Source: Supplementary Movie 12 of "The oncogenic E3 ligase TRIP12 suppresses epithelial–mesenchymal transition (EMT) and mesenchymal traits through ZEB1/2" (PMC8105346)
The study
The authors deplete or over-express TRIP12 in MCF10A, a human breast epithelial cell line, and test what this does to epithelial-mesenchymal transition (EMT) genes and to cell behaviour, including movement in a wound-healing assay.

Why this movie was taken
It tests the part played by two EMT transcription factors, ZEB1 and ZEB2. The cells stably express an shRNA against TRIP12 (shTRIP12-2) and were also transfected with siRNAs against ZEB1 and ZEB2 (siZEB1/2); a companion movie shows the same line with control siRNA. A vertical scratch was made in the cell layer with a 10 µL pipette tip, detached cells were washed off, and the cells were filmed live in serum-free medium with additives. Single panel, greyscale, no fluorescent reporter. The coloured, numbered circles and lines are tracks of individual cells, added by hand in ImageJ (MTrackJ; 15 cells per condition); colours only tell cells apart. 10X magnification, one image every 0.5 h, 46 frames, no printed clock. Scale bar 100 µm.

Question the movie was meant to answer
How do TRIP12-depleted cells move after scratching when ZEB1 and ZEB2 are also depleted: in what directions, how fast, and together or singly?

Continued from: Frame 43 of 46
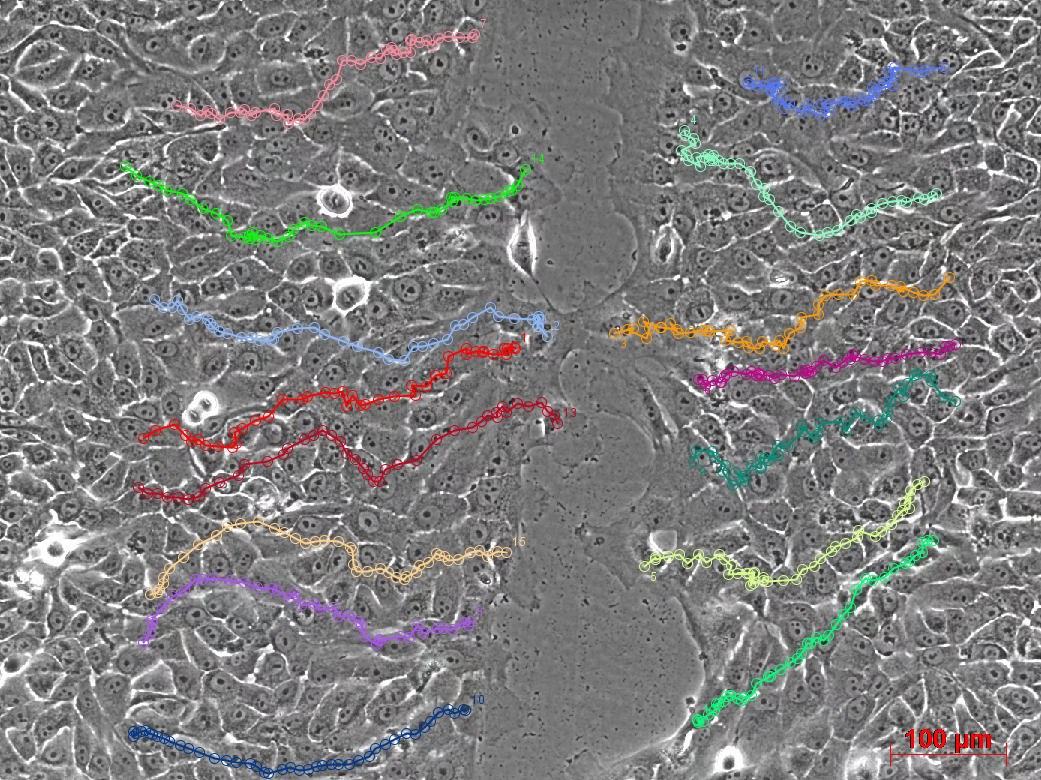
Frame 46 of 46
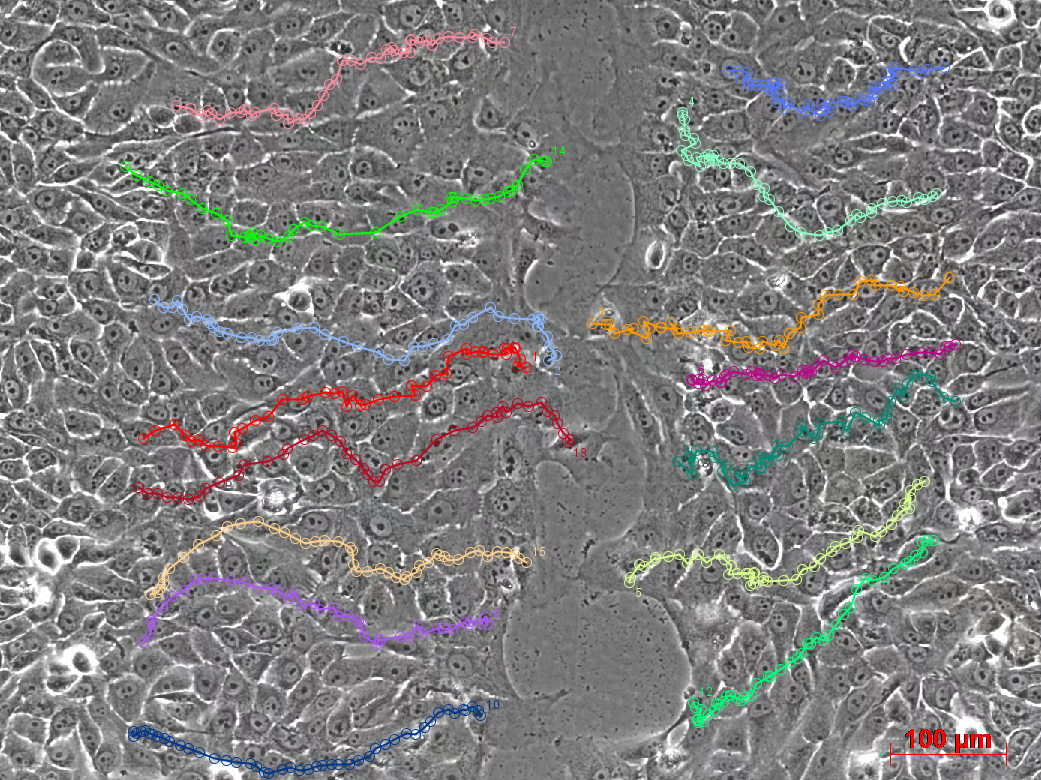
The sheet ends the movie still closing collectively, with its movement redirected around the contacts. Cells 2, 1 and 13 turn together along the wound axis, 2 and 1 into the space enclosed between the first two bridges, which thin lamellae now largely cover, and 13 toward the lower pocket. Cell 2 is back to about 14 µm/h, so contact made it pause and then turn rather than stop for good. Cell 3 still crosses at about 14, so contact inhibition is at most partial. Bright border segments now appear beneath 3, perhaps the first sign of a new cell boundary at the seam. Lamellae ahead of 15 and 5 also meet, making a third bridge. Cell 4 slides along its margin, 6 makes only about 3 µm/h, and 12 turns back beside the lower pocket.

The lens-shaped cell below 14 briefly became a doublet, then elongated and flattened, favouring division at the margin over simple contraction. The rounded cells behind it also respread within about 1 h.

After 22.5 h, pockets remain. Tracked cells have net displacements of about 290–370 µm on the left and 190–310 µm on the right, and none left singly. That fits retained epithelial coupling. In the control-siRNA wound of the same line, by contrast, spindle-shaped cells leave and cross the gap singly, so the cohesion here plausibly depends on ZEB1/2 depletion, although one wound each cannot prove it.

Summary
MCF10A cells heal a scratch by crawling as a connected sheet. Border cells spread lamellae over the exposed substrate, while junctions probably carry traction to the rows behind; debris carried several rows back shows that followers moved too. At 0 h the gap was about 640 µm and the right edge was partly damaged. By 3 h both sides were advancing. By 6 h pointed leaders had formed on the left, and neighbours streamed toward them. From 8.5 h those neighbours turned straight into the gap, giving a broader front. At 12.5–15 h the left surged, with the fastest tracked cell near 33 µm/h, while most of the right slowed to 10 or less. Lamellae ahead of cells 2 and 3 met by about 18.5 h and split the wound into pockets. A second contact formed ahead of cell 13 by about 20 h, and a third ahead of 15 and 5 by 22.5 h, but closure was incomplete. Cells also divided within the sheet, although the tracks show that migration drove most of the closure.

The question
The cells moved together: no tracked cell visibly separated or crossed alone. All 15 headed mainly into the gap, with detours along the margin and turns often shared by neighbours (frames 13, 26, 46). Net speeds were about 13–17 µm/h on the left and 8–14 on the right, with interval speeds of about 2–33. Paths were fairly direct: net distance averaged about 0.74 of path length, at about 18 µm/h along the path. The movie answers the descriptive question clearly, most directly in frames 18–46. The control-siRNA companion looks very different. From a gap of similar width, many spindle-shaped cells leave singly and wander. Eleven of its tracks that could be followed cleanly average about 34 µm/h along the path, with a net-to-path ratio near 0.43. So with ZEB1/2 targeted, cells were slower, straighter and more cohesive, as expected if ZEB1/2 sustain the scattering of TRIP12-depleted cells. The causal answer is still partial: this is one wound each, the control cells already look looser and more elongated at the start, and neither knockdown nor E-cadherin is visible.

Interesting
1. Beside cell 12, the margin stayed smooth and concave for hours and barely advanced (frames 31–43). An actomyosin cable may hold it back, or early scratch damage may have left a tether. I am moderately sure of local restraint and unsure of its cause. Myosin and F-actin imaging with laser cuts along the arc would test this.

2. When the fronts met, cell 2 stopped for about 2 h and then turned along the wound with 1 and 13, while cell 3 kept crossing (frames 38–46). Contact may pause and redirect migration more than end it, and not equally on both sides. The pause and turn are clear, but the mechanism is uncertain; crowding could also explain them. Live E-cadherin and Rac reporters at the seam would help, as would blocking E-cadherin.

3. Cells divided even near or at the front in serum-free medium, usually going from doublet to flattened within about 1–1.5 h, without visibly breaking the sheet. Stretch or released crowding might promote this, but higher division near the wound has not been shown. I am fairly sure of the divisions and unsure of any wound effect. Histone-reporter imaging with division counts by distance from the edge, with and without cell-cycle block, would test it.

